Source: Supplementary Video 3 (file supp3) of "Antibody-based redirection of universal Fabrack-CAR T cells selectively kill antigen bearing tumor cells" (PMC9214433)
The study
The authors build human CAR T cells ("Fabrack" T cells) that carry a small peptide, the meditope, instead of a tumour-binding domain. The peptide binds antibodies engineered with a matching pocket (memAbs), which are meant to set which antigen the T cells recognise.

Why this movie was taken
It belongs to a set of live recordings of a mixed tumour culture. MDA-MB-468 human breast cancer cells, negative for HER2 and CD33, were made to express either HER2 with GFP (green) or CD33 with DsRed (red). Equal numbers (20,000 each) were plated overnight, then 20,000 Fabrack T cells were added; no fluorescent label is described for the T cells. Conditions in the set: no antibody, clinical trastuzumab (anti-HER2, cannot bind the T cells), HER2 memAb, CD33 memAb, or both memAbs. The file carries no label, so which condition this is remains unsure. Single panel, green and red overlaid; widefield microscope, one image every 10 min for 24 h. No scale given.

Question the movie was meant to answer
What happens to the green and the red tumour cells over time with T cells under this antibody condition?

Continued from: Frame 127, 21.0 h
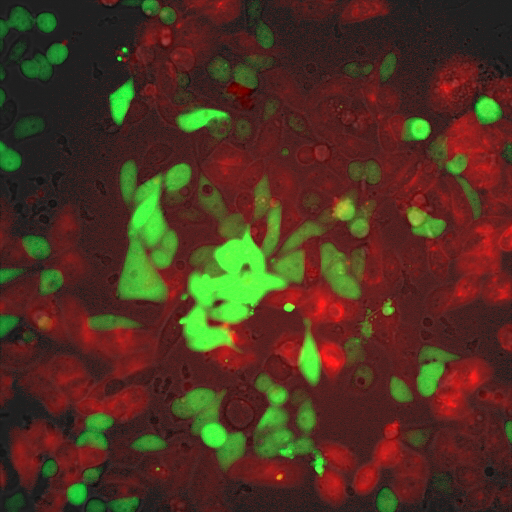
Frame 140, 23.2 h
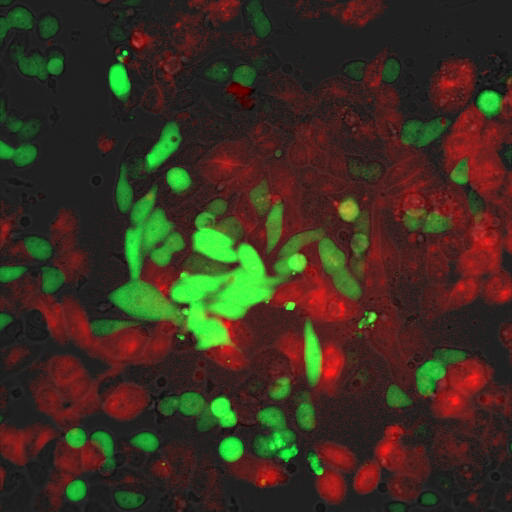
HER2 cells keep dividing and crawling late in the recording, so this population is still not under broad attack. The dim HER2 spindle with the dark disc rounds by 22.0 h, stays spherical for about 30 minutes, blebs at 22.7 h and is two bodies by 22.8 h, one still holding the disc. Whether vacuole or engulfed cell, the inclusion neither killed it nor stopped mitosis. The bright sphere in the lower cluster splits by 21.3 h. The upper-right sphere, round since about 16 h and probably the two daughters born there at 14.3 h lying one over the other, separates into two lobes at 21.2 h and spreads, so prolonged rounding did not mean death. The angular cell right of the island rounds by 22.5 h and blebs, as if entering division, but two separate daughters are not clear.

The GFP vesicles right of the island stay as a clump, confirming that cell's death, and knobbed bodies in the lower cluster persist, perhaps with a new blebbing neighbour.

Among CD33 cells, the rounded ones above centre re-spread, favouring division, while two beside a right-hand HER2 cell look granular by 23.2 h, possibly dying. The aggregate-covered mass is now less covered and keeps DsRed, further weakening T-cell killing there. The lower DsRed haze is background, not cell loss.

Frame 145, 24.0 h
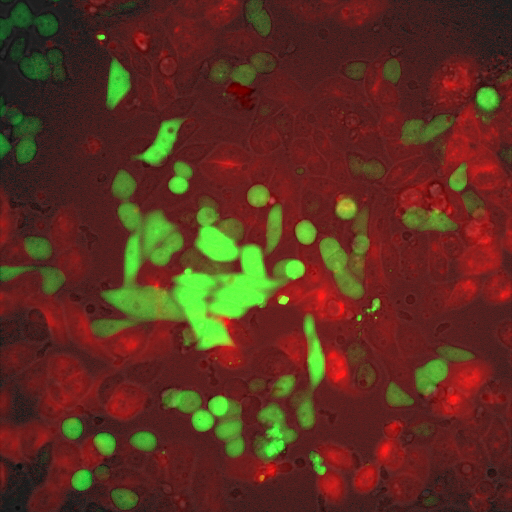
HER2 cells are still entering and completing mitosis at 24 h. The sphere below the lower cluster becomes two bodies by 23.5 h, and the one above the brightest island becomes a pair by 23.8 h. Two spread or spindle-shaped cells near the island round up by 23.7 to 23.8 h, and a flat cell in the lower cluster balls up within the last ten minutes; all keep GFP, so mitotic entry is likely but unfinished. The upper-left oval spreads into an angular, adherent cell.

Death remains local: knobbed bodies and GFP vesicles persist, while a granular CD33 cell at the right now bears pale blisters, strengthening the dying reading. Most other CD33 cells stay intact; the sudden DsRed haze is background.

After a day, neither population has been cleared and no convincing T-cell cluster has formed. That fits a condition without a working CAR bridge, such as no antibody or trastuzumab. In the companion recordings where killing happens, the targeted cells are already fragmenting by 6 h, so weak or slow memAb killing is an unlikely alternative here.

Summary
Fabrack T cells need a memAb to bridge the tumour antigen and the meditope on the CAR. Without that bridge, HER2 (GFP) and CD33 (DsRed) cells should both escape directed killing. Here both populations survived the day and kept dividing. HER2 cells divided from the first hour to 23.8 h. CD33 cells also divided throughout, for example at 2.7, 3.0, 6.0, 7.5 and 13.3 h, and their daughters often flattened again. Many cells stayed round for 20 to 30 minutes before splitting, but some did so for about two hours, so rounding or brief wrinkling alone did not mean death.

HER2 cells drew in as they multiplied: the GFP-covered area fell by almost half by 14.3 h and then levelled off, while the number of GFP bodies held at about 65 to 80. They became smaller and rounder, not clearly fewer. The area of structured DsRed signal rose rather than fell.

Deaths were scattered. Single CD33 cells became granular near 2.5, 3.0, 6.5, 13.3 to 13.7 and 16.3 h. HER2 cells near the top and in the lower cluster became knobbed from 14.7 h and were fragments by 16.8 h, and another balled up at 18.7 h and broke into GFP vesicles by 21.0 h. Presumed T cells, unlabelled and so identified only by size and shape, crawled but formed no convincing cluster on a dying target.

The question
Both tumour populations persist, with isolated deaths in each and no selective loss. The companion recordings show what killing looks like: in one, HER2 coverage falls about fourfold with GFP fragments by 6 h; in another, the structured DsRed area more than halves while HER2 coverage holds; in a third, both break up. A fourth resembles this movie, with both populations surviving and a milder HER2 contraction. HER2 memAb, CD33 memAb and both memAbs are therefore unlikely here, leaving no antibody or trastuzumab. If the five files follow the order in which the conditions are listed, this one is trastuzumab, which binds HER2 but cannot hold the T cell. That is an inference, since the movie carries no label. Whether trastuzumab causes the stronger HER2 contraction cannot be told from one field each.

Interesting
1. Dark discs sit inside some HER2 cells, one already at 0.0 h. One moved and deformed at about 6 h; two disc-bearing cells divided, at about 14 and 22.8 h, and a disc was seen in a daughter each time. They could be vacuoles or engulfed cells, even T cells. Immune killer cells inside tumour cells are reported to die there (PMC3824662) or to kill the host from within (PMC9016064); here the hosts that could be followed survived. I am fairly sure they are tolerated but unsure what they are. Labelled T cells, a LAMP1 or membrane marker and confocal sections would tell.

2. Dividing cells of both types bleb strongly, then smooth within about 10 to 30 minutes (HER2 at 11.3 and 14.0 h, CD33 at 13.2 h), whereas cells knobbed from 14.7 h fragmented. Polar blebs are a known part of cytokinesis (PMC6933522). Recovery may separate this from apoptosis, but one HER2 sphere stayed knobbed for hours and kept GFP. I am moderately sure; a caspase-3/7 reporter with a chromatin marker would test it and improve automated death scoring.

3. HER2 cells curl into crescents against rounded CD33 cells (15.5 h), and one later spread into an angular cell. This may be adhesion, squeezing or attempted engulfment. I am sure of the shape but not the cause. Membrane-labelled confocal imaging without T cells, with or without ROCK inhibition, would help.

